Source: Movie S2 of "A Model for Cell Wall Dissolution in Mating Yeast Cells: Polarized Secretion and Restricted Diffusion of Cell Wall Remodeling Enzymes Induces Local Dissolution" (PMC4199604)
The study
The authors ask how mating yeast cells control the removal of the cell wall between partners. They expose single-mating-type cells to synthetic mating pheromone in different physical surroundings: free in liquid, attached to one surface, or confined between two surfaces.

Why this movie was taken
It is one of three independent recordings of the confined condition. Saccharomyces cerevisiae MATa bar1Δ cells, which lack the protease that degrades α-factor, are held in a microfluidic chamber about one cell high, between a silicone ceiling and a glass floor. Medium with 50 nM α-factor is perfused constantly at room temperature. Single panel, differential interference contrast, 20x air lens; grey levels show cell relief, with no fluorescent marker. One image every 10 min for five hours; the printed clock is in hours:minutes. White arrows were added by the authors to mark selected cells. Scale bar 10 µm.

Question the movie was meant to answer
How do confined cells respond to five hours of constant pheromone, in shape, growth and condition, do all cells respond alike, and when do any changes occur?

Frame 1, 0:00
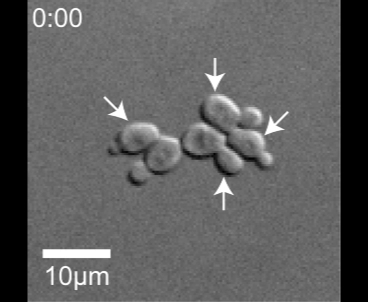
These are haploid MATa budding yeast, each a turgid cell whose internal pressure is held in check by a glucan, mannoprotein and chitin wall. From other work, α-factor binds the receptor Ste2, and the freed Gβγ drives a MAP kinase cascade through Fus3. Far1 then blocks the cell cycle in G1, and Cdc42-directed secretion shifts growth from budding to a mating projection (shmoo). A mating cell must eventually dissolve its wall where it meets a partner, but an opening made anywhere else would let turgor burst it. With no MATα partner here, and no Bar1 to degrade the α-factor, the pheromone signal should stay steady. The experiment therefore asks what growth and wall remodelling do when cells are squeezed between floor and ceiling.

At 0:00 the cells are still in vegetative form. About five ovoid mothers, roughly 6 µm long, each carry a bud, ranging from a tiny one on the left arrowed cell to a nearly grown one on the central mother. They are therefore at different points of the cycle and past Start, so they will probably finish dividing before they can arrest. All have smooth, intact outlines and strong relief, with no clear projections or lysed cells.

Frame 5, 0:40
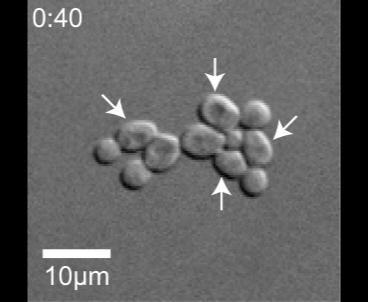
The cells are still spending their growth on buds, not mating projections. Over 40 min the smallest bud, on the left arrowed cell, expands from about 1.5 to 4 µm, and the buds at the other edges of the cluster also round up to about 4 µm, while the mothers barely enlarge. This is the pattern of Cdk-driven secretion directed into the daughter. Far1 cannot readily halt cells already past Start, so this is probably cycle completion despite pheromone. These images cannot tell which pairs have finished cytokinesis.

A new small cell body becomes visible at 0:30 in the crowded centre and reaches roughly 2–3 µm by 0:40, as the right arrowed cell is displaced and turned. It is probably a new bud from the central mother, beside her nearly grown daughter, as haploid axial budding would predict, though the top arrowed cell could be its source. If so, its parent probably passed Start before the pheromone arrest took hold. No cell has a clear shmoo tip, and none has lysed.

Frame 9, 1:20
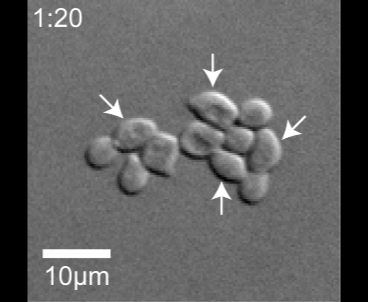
The cells are now switching from budding to pheromone-directed polarised growth, though not in step. The top arrowed cell leads: it lengthens from about 6 to 8 µm, visibly by 1:00, and its free end tapers away from its neighbours. By 1:10 two unarrowed cells in the left group follow. The larger puts out a narrow corner-like projection that sharpens by 1:20, and the smaller, formerly round cell becomes pear-shaped, so this recent daughter can respond too. Probably Gβγ–Far1 has recruited Cdc24 to activate Cdc42 at one site, focusing actin cables, secretion and wall synthesis there. With uniform α-factor, there is no gradient to orient these sites.

The right and lower arrowed cells elongate more bluntly, while the upper-right cell stays round. The small central cell grows to about 4 µm, consistent with a late bud finishing its growth. The staggered onset probably reflects when each cell reached G1. All outlines remain intact, so wall remodelling has not yet caused visible lysis.

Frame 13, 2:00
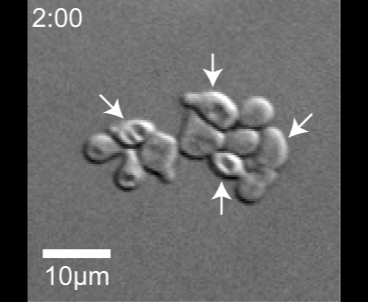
Two arrowed cells collapse abruptly, probably by lysis, while their neighbours keep building mating projections. The lower cell changes between 1:20 and 1:30, the left one between 1:40 and 1:50. Each goes within one 10-min interval from a smooth, filled body to a smaller, wrinkled shell with harsh internal relief, and neither recovers. That fits turgor loss through a breached wall, leaving a shrunken remnant, though the breach itself is not visible. A brief internal ring in the unarrowed pointed cell disappears, so that is more likely vacuole movement.

Both casualties had begun polarised growth. The lower cell was only bluntly tapered, but the left cell had a small outgrowth beside the far-left cell by 1:30, stretched that end at 1:40, and leaves a shell with a narrow, knobbed stub there. Survivors grow in the same way: the top arrowed cell extends a narrow tip, the pear-shaped cell lengthens its neck, the far-left cell tapers toward that neck, and the central mother grows a corner beside the top cell. The lower-right cell also raises a corner beneath the right arrowed cell and draws it into a thin projection by 2:00. Forming a projection therefore does not by itself separate the dead from the living. Probably secreted wall hydrolases outpaced synthesis in the collapsed cells, but pheromone death without local wall opening remains possible.

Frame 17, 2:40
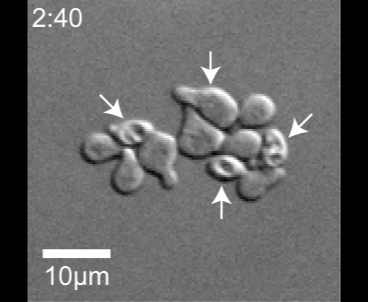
A third arrowed cell dies, again abruptly. The right cell is a smooth, filled crescent at 2:00, and by 2:10 it is a shorter, wrinkled shell that stays that way. This repeats the probable turgor loss seen in the other two, whose remnants persist, so most of the wall evidently outlasts the collapse. This cell too had probably built a projection, hidden in the crowded gap next to the lower remnant: a faint knob there at 2:00 stands out after the collapse as a narrow, round-ended stub joined to the shell. With the left cell, that makes two of three casualties whose shells keep a narrow outgrowth, which fits wall remodelling at a polarity site as the hazard. The round upper-right cell, which has not visibly polarised, remains intact, as does the small central cell.

The survivors keep adding wall and membrane at stable polarity sites. The top arrowed cell's tip and the pointed cell's projection each advance about 1 µm, the latter becoming a rounded neck, and the lower-right unarrowed cell lengthens its thin projection. The central mother sharpens into the gap under the top cell, while the pear-shaped cell mainly enlarges its body. Staggered deaths under constant α-factor suggest that each cell reaches its breaking point separately.

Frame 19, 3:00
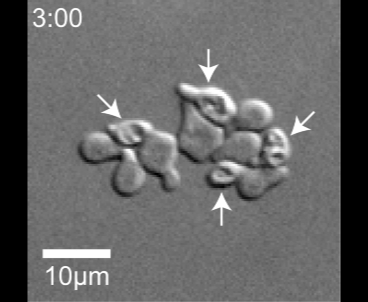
The top arrowed cell, which had the longest-established projection, now dies as well. It is smooth and filled at 2:40, but by 2:50 its body has narrowed to a wrinkled shell that stays collapsed at 3:00. The projection keeps its outline, so most of the shmoo wall remains rigid after turgor is probably lost. The breach itself is not visible, but one at the tip, where wall hydrolases are thought to be delivered, would fit. With the stubs on the left and right shells, three of the four casualties had probably formed a narrow projection, and free space ahead of the top cell's tip did not protect it.

All four arrowed cells have now collapsed, one by one between 1:20 and 2:50, while every unarrowed cell remains intact under the same pheromone. Between 2:50 and 3:00 the group rearranges: the lower remnant is displaced outward, the central mother becomes more angular, and the small central cell spreads a lobe along her flank into the space, probably by continued growth combined with the shifting contacts. The upper-right cell moves against the small one, while the left group changes little.

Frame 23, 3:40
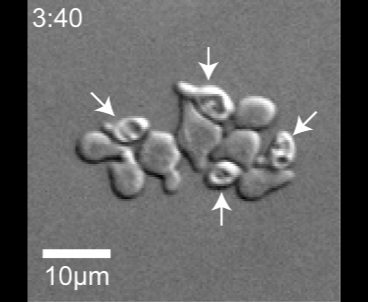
The survivors keep growing, and the central mother now seems to have opened a second growth site. Her end opposite the corner under the dead top cell tapers from 3:10 and advances about 1.5 µm as a narrow point by 3:40. In other work many bar1Δ yeast given α-factor above about 50 nM make second projections, although those cells were in a gradient (PMC2586657). Her Cdc42 polarity site has therefore probably relocated, although squeezing between neighbours could also help shape her. The upper-right cell, round until now, lengthens from about 5 to 6 µm without a narrow tip, perhaps an early or weakly focused response.

The far-left cell stretches its tapered end to the pear-shaped cell's neck. Both should be MATa, so this contact is not mating, and both outlines stay intact. The pointed cell's neck barely changes.

No further cell collapses in these 40 min, so continued projection growth does not bring immediate lysis. The four remnants never refill; they mostly shift and turn, probably pushed by their growing neighbours.

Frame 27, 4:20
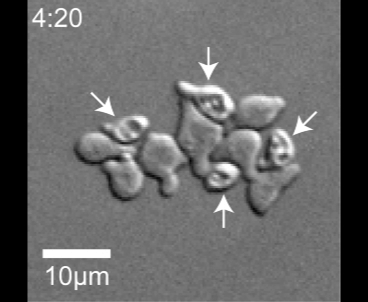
The survivors are all still responding to pheromone, and several now appear to start a second growth site. The lower-right cell keeps its first projection while its rounded opposite end tapers to a point. The pointed cell, whose older neck barely advances, sharpens a new corner toward the central mother, and the pear-shaped cell gains a small shoulder beside its neck. The small central cell, which already has a lobe along the mother's flank, now sends a finger from its other side between two remnants into the lower-right cell, probably helping push that cell outward. This strengthens the idea that Cdc42 polarity sites relocate under sustained, uniform α-factor, though crowding may also shape these corners.

The upper-right cell finally focuses its growth, angular by 3:50 and about 7 µm long with a small outer tip by 4:20. Its late response shows that it survived earlier without being pheromone-blind. The mother's second projection thickens into a blunt lobe.

No further cell collapses, so new growth sites do not promptly cause lysis.

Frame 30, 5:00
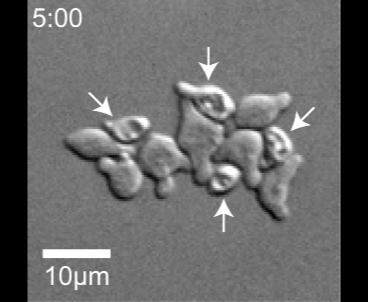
The seven survivors stay committed to pheromone-directed growth to the end, and one more opens a second site. The far-left cell keeps its old neck, but its formerly round rear tapers to a point, mostly between 4:40 and 5:00. The small central cell's finger lengthens and rounds at its tip, while its older lobe along the mother hardly advances, so growth has shifted to the newer site. The upper-right cell's tip becomes a narrow knob, bringing it to nearly 9 µm, the pear-shaped cell's shoulder becomes a rounded lobe, and the lower-right cell's second projection lengthens. The pointed cell's new corner now presses against the central mother. No new buds are evident, consistent with sustained Far1 arrest and repeated Cdc42 repolarisation.

No further cell collapses. Four of eleven visible cells died, all between 1:20 and 2:50, so within this cluster risk seems highest around the first projections. Confinement may trap secreted hydrolases against the wall. Survivors are perhaps protected by Pkc1–Mpk1 wall repair, which other work finds activated by pheromone-driven growth and needed to prevent lysis (PMC12363806). Without unconfined or pheromone-free controls here, this movie alone cannot show that confinement or pheromone caused the deaths.

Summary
Pheromone signalling arrests MATa cells in G1 and redirects Cdc42-guided secretion into mating projections, where the wall must be remodelled without yielding to turgor. Here, cells first finished growing existing buds (0:00–0:40), probably because they had already passed Start. Polarised growth then began out of step: the top arrowed cell lengthened by 1:00, others tapered by 1:20, and the upper-right cell stayed round until after 3:00. Four of eleven cells collapsed, each within one 10-min interval: the lower arrowed cell at 1:20–1:30, left at 1:40–1:50, right at 2:00–2:10 and top at 2:40–2:50. Three of the four shells keep a narrow projection or stub, so most casualties had probably already polarised. The shells never refilled, consistent with wall breach and turgor loss. The seven survivors kept growing, and six opened a second growth site between about 3:10 and 5:00, without further collapse or evident new buds. Cdc42 sites probably relocated under sustained α-factor. Excess wall hydrolysis over synthesis is a plausible cause of death, but was not seen directly.

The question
The movie answers this partly. Its description is clear: confined cells complete bud growth, then polarise and form projections, and a minority die abruptly. They do not respond alike. Polarisation shows by 1:20; three arrowed cells are shells by 2:40, the fourth by 3:00 (collapse seen at 2:50), and seven intact cells bear projections at 5:00. Deaths span 1:20–2:50, roughly 30–110 min after the first visible elongation. The two sibling recordings (Movies S1 and S3) also show four marked collapses each, at about 1:10–2:20 and 1:40–4:10, so abrupt death of a minority repeats but its time window does not. The cause is not answered by this movie alone. DIC shows collapse but no breach or leakage, and none of these recordings is unconfined or pheromone-free. The authors' sorbitol recording (Movie S4) supports osmotic lysis: only a few shells appear in five hours with sorbitol, then many cells collapse within 10 min of its removal. One cluster of eleven related cells cannot give a reliable death rate.

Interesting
1. Three of the five original mothers died here but only one of six bud-derived cells. This is probably chance, because in each sibling recording two of the four casualties first appeared as buds during the movie. Time since a cell's own last division may matter more than age. Low confidence: pedigrees are inferred from position. Test: track many pedigrees with a G1 reporter such as Whi5-GFP and align deaths to each cell's G1 entry.

2. Deaths stopped here before most second projections appeared. Survivors may have adapted through Pkc1–Mpk1 or calcineurin, or fragile cells may simply have been lost first. It is not general: in Movie S3 two cells born as late buds collapsed at 3:40 and 4:10, still rounded and without a clear projection, while older neighbours survived. That argues against a cluster-wide end of risk, and shows that a visible projection is not required. Test: image polarity and Mpk1 or Crz1 reporters, inhibit calcineurin after 3 h, and count later lysis against cell birth time.

3. The top cell's projection kept its outline after its body narrowed, and the left and right shells keep stubs, suggesting a local breach in an otherwise stiff wall. Moderate confidence, since 20x DIC could miss widespread thinning. Sorbitol protection in Movie S4 fits a wall too weak for turgor but does not locate the weakness, and its washout lacks a pheromone-free control. Test: propidium iodide with cytoplasmic GFP to locate leakage, electron microscopy of remnants, and the same washout without α-factor.

